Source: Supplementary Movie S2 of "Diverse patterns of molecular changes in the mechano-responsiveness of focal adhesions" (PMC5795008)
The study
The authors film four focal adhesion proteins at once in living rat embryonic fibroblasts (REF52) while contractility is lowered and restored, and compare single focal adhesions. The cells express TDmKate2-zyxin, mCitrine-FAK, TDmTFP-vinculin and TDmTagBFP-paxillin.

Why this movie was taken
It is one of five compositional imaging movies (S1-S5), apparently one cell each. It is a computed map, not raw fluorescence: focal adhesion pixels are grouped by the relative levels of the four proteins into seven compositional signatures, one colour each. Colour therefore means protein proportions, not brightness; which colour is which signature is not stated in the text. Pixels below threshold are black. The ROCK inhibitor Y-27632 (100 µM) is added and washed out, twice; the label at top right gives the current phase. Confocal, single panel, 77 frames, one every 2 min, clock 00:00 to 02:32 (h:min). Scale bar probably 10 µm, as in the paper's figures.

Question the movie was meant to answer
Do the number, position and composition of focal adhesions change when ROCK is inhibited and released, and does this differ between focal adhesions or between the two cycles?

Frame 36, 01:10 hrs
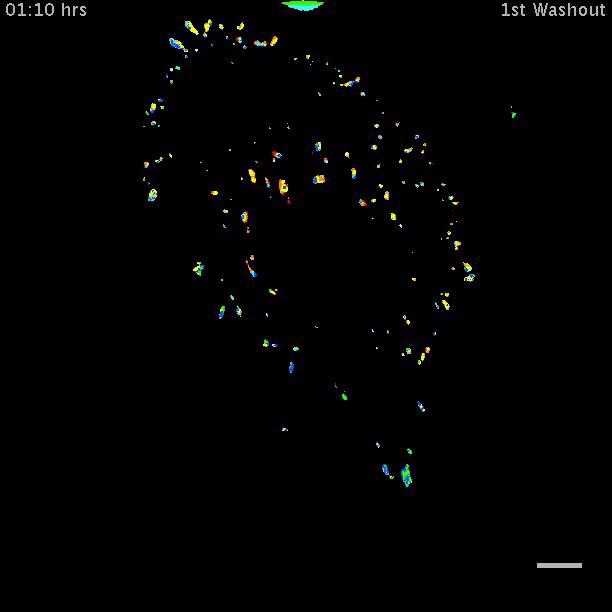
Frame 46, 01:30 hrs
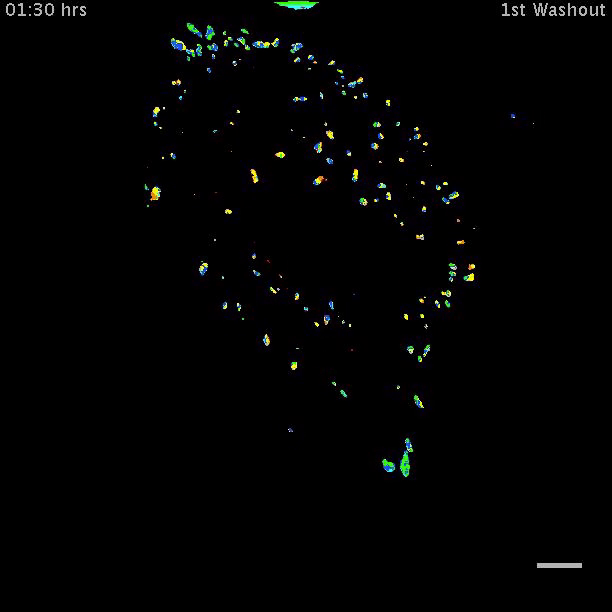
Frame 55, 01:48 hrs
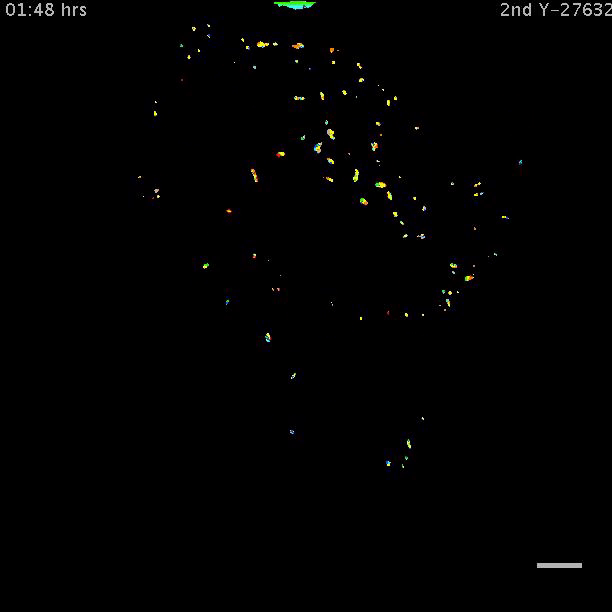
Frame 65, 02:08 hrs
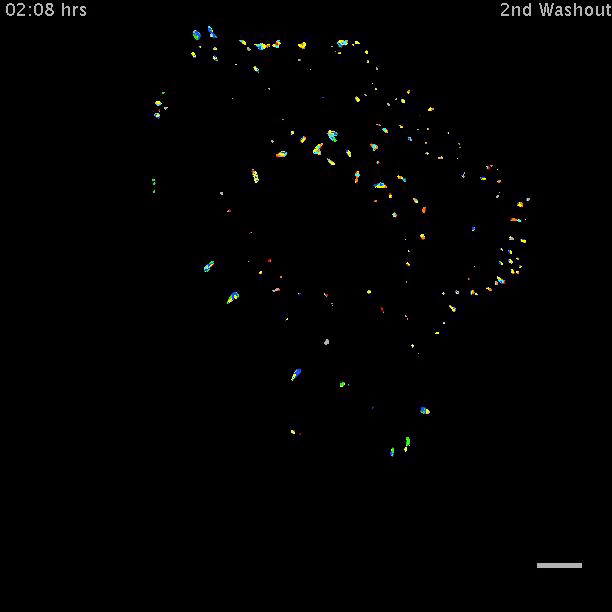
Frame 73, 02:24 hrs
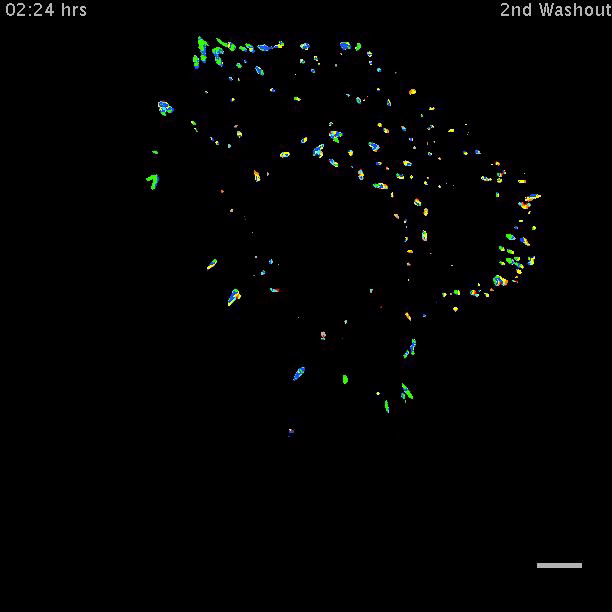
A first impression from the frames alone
An inner plaque keeps its pre-drug composition for about 20 min of inhibition, then switches quickly. Seen: one plaque in the resistant cluster keeps its main pre-drug signatures at 01:34, 01:38, 01:44 and 01:52, while many adhesions elsewhere have changed or gone. By 01:56 it has moved to the drug-associated mix, still in place, and by 02:08 it is changing back. In the first cycle the large inner plaque also lagged, by about 8 min. Inference: inner adhesions may hold tension or a slowly exchanging scaffold until a local threshold is crossed, so composition is not set by global ROCK activity alone.

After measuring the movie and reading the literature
One adhesion answers the relaxing drug late
In one of five filmed cells, one inner anchoring patch (1 of 15 followed there) still showed many zyxin-rich pixels 20 minutes after a tension-lowering drug and lost them within about four minutes, but its mix had already been fluctuating and neither a tension threshold nor protection by inner position is shown.

The deciding tests, raw protein ratios and local tension, cannot be run: the movie contains only colour classes. What can be said is about one plaque in one of five cells, with a count of similar events elsewhere.

Focal adhesions lose zyxin first when actomyosin tension falls. Green, blue, yellow and cyan are zyxin-rich classes; red, grey and orange are zyxin-low. The plaque at x 318, y 147 stays nearly in place through the second inhibition. At frame 57, 20 min after the drug label, green, blue and cyan still made up 0.87 of its non-grey pixels; at frame 59 they made up 0.04, and by frame 67 0.64. The whole cell had fallen to 0.07 of all pixels by frame 57. It alone among 15 zyxin-rich plaques tracked here kept both mix and size at 18-22 min.

It did not hold steady. Counting grey pixels, its share fell from 0.50 to 0.11 by frame 54, rebounded to 0.47 and fell to 0.03. The reader's frames missed those lows. The last drop came with loss of a third of its area, although surviving pixels also recoloured. The new mix includes much yellow, still a zyxin-rich class. The first-cycle lag of 6-8 min is real, but followed by gradual change.

Late drops do occur beyond noise: 9 of 39 drug-treated plaques still zyxin-rich at 10-14 min, against 4 of 228 untreated, in equal windows. Only 5 of 39, all in S1 and S5, held most of their share until the drop (3 of 228 untreated). In class counts of seven such plaques, four step down through the classes, two are mostly grey and one fits neither. Area stayed nearly constant in 6 of the 9, so shrinkage is not the general cause.

Inner position does not protect: 2 of 79 inner and 17 of 106 outer plaques kept mix and size. Without S1 it is 2 of 67 and 5 of 76, no difference. Earlier work found central adhesions dissociating faster.

The best account, an inference, is ordinary spread in graded zyxin loss sharpened by hard classes. The source paper's single-adhesion traces are mostly gradual and varied, and it already concludes that local cues shape each adhesion's response. It does not report latency per plaque. A threshold remains possible but untested.

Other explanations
1. Local threshold release of tension or scaffold (about 10%). For: last step 2-4 min, surviving pixels change too; held-then-dropped course in 5 of 39 drug v 3 of 228 untreated at-risk plaques, p 0.002. Against: all 5 are in S1 and S5, 0 of 2 in S2 in that window; 1 of them is a class ladder and 2 grey-dominated or partly so by class count; the target itself was not held; plaques within a cell are not independent; no force or actin channel.
2. Inner position protects composition (under 5%). Holders at 18-22 min: 2 of 79 inner v 17 of 106 outer; without S1, 2 of 67 v 5 of 76, p 0.45. So no inner protection is seen; the opposite trend rests on S1. Depth correlation in S2 alone is +0.43, p 0.11, n 15, in the reader's direction but not significant.
3. Selection of one noisy trace (about 5%). For: p95 frame-to-frame change 0.52 in this phase and 0.40 untreated. Against: share near zero at frames 59, 60, 62-64 and recovery in place.
4. Artefact of drift, focus, splice or replacement (about 2%). Against: checks. Residual error from forced bleaching correction or channel alignment (Methods) cannot be fully excluded.

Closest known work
PMC5795008 (source, opened): nearest; same cells and drug, response heterogeneity of single adhesions; differs in having no latency measure. PMC3767655 (opened, passages): Y-27632 removes zyxin first (tau 7-8 min) and FAK/vinculin last (25-28 min); central adhesions dissociate 1.3-2 fold faster than peripheral, which opposes inner protection; population averages, not one plaque. PMC2270910 (opened, passages): fixed REF52 compositional imaging, sub-domains and ROCK-sensitive signatures; no live timing. PMC6639384 (opened, passages): stable and exchanging pools and location dependence by photobleaching; a possible scaffold, no ROCK inhibition in passages read. PMC3726642 (abstract only): tension insensitivity until stress is very low; a lead, not a test. What is left as new: only the timing of this one plaque and the small set of late droppers.

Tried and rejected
Drift, splice, repeated frames: none. Loss of a blue lobe alone: rejected, surviving pixels change too. Shrinkage as the general cause of late drops: not supported, area >=0.92 in 6 of 9. Inner position: no protection. First count of drops at >=16 min, not limited to plaques at risk, showed no excess: 12 of 546 drug v 10 of 412 untreated, and by movie only S1 and S3 exceeded untreated. Limited to plaques at risk: 14 of 39 v 10 of 228 with a looser end-of-window rule, 9 of 39 v 4 of 228 with equal windows, 0 of 2 in S2 because the target's drop comes at the window's end. The S4 plaque (440,456) from a check is merging and fragmenting, not a clean switch (a check picture). First-cycle plaque first taken wrongly at (312,241), corrected in a check. A check returned nothing and was rerun.

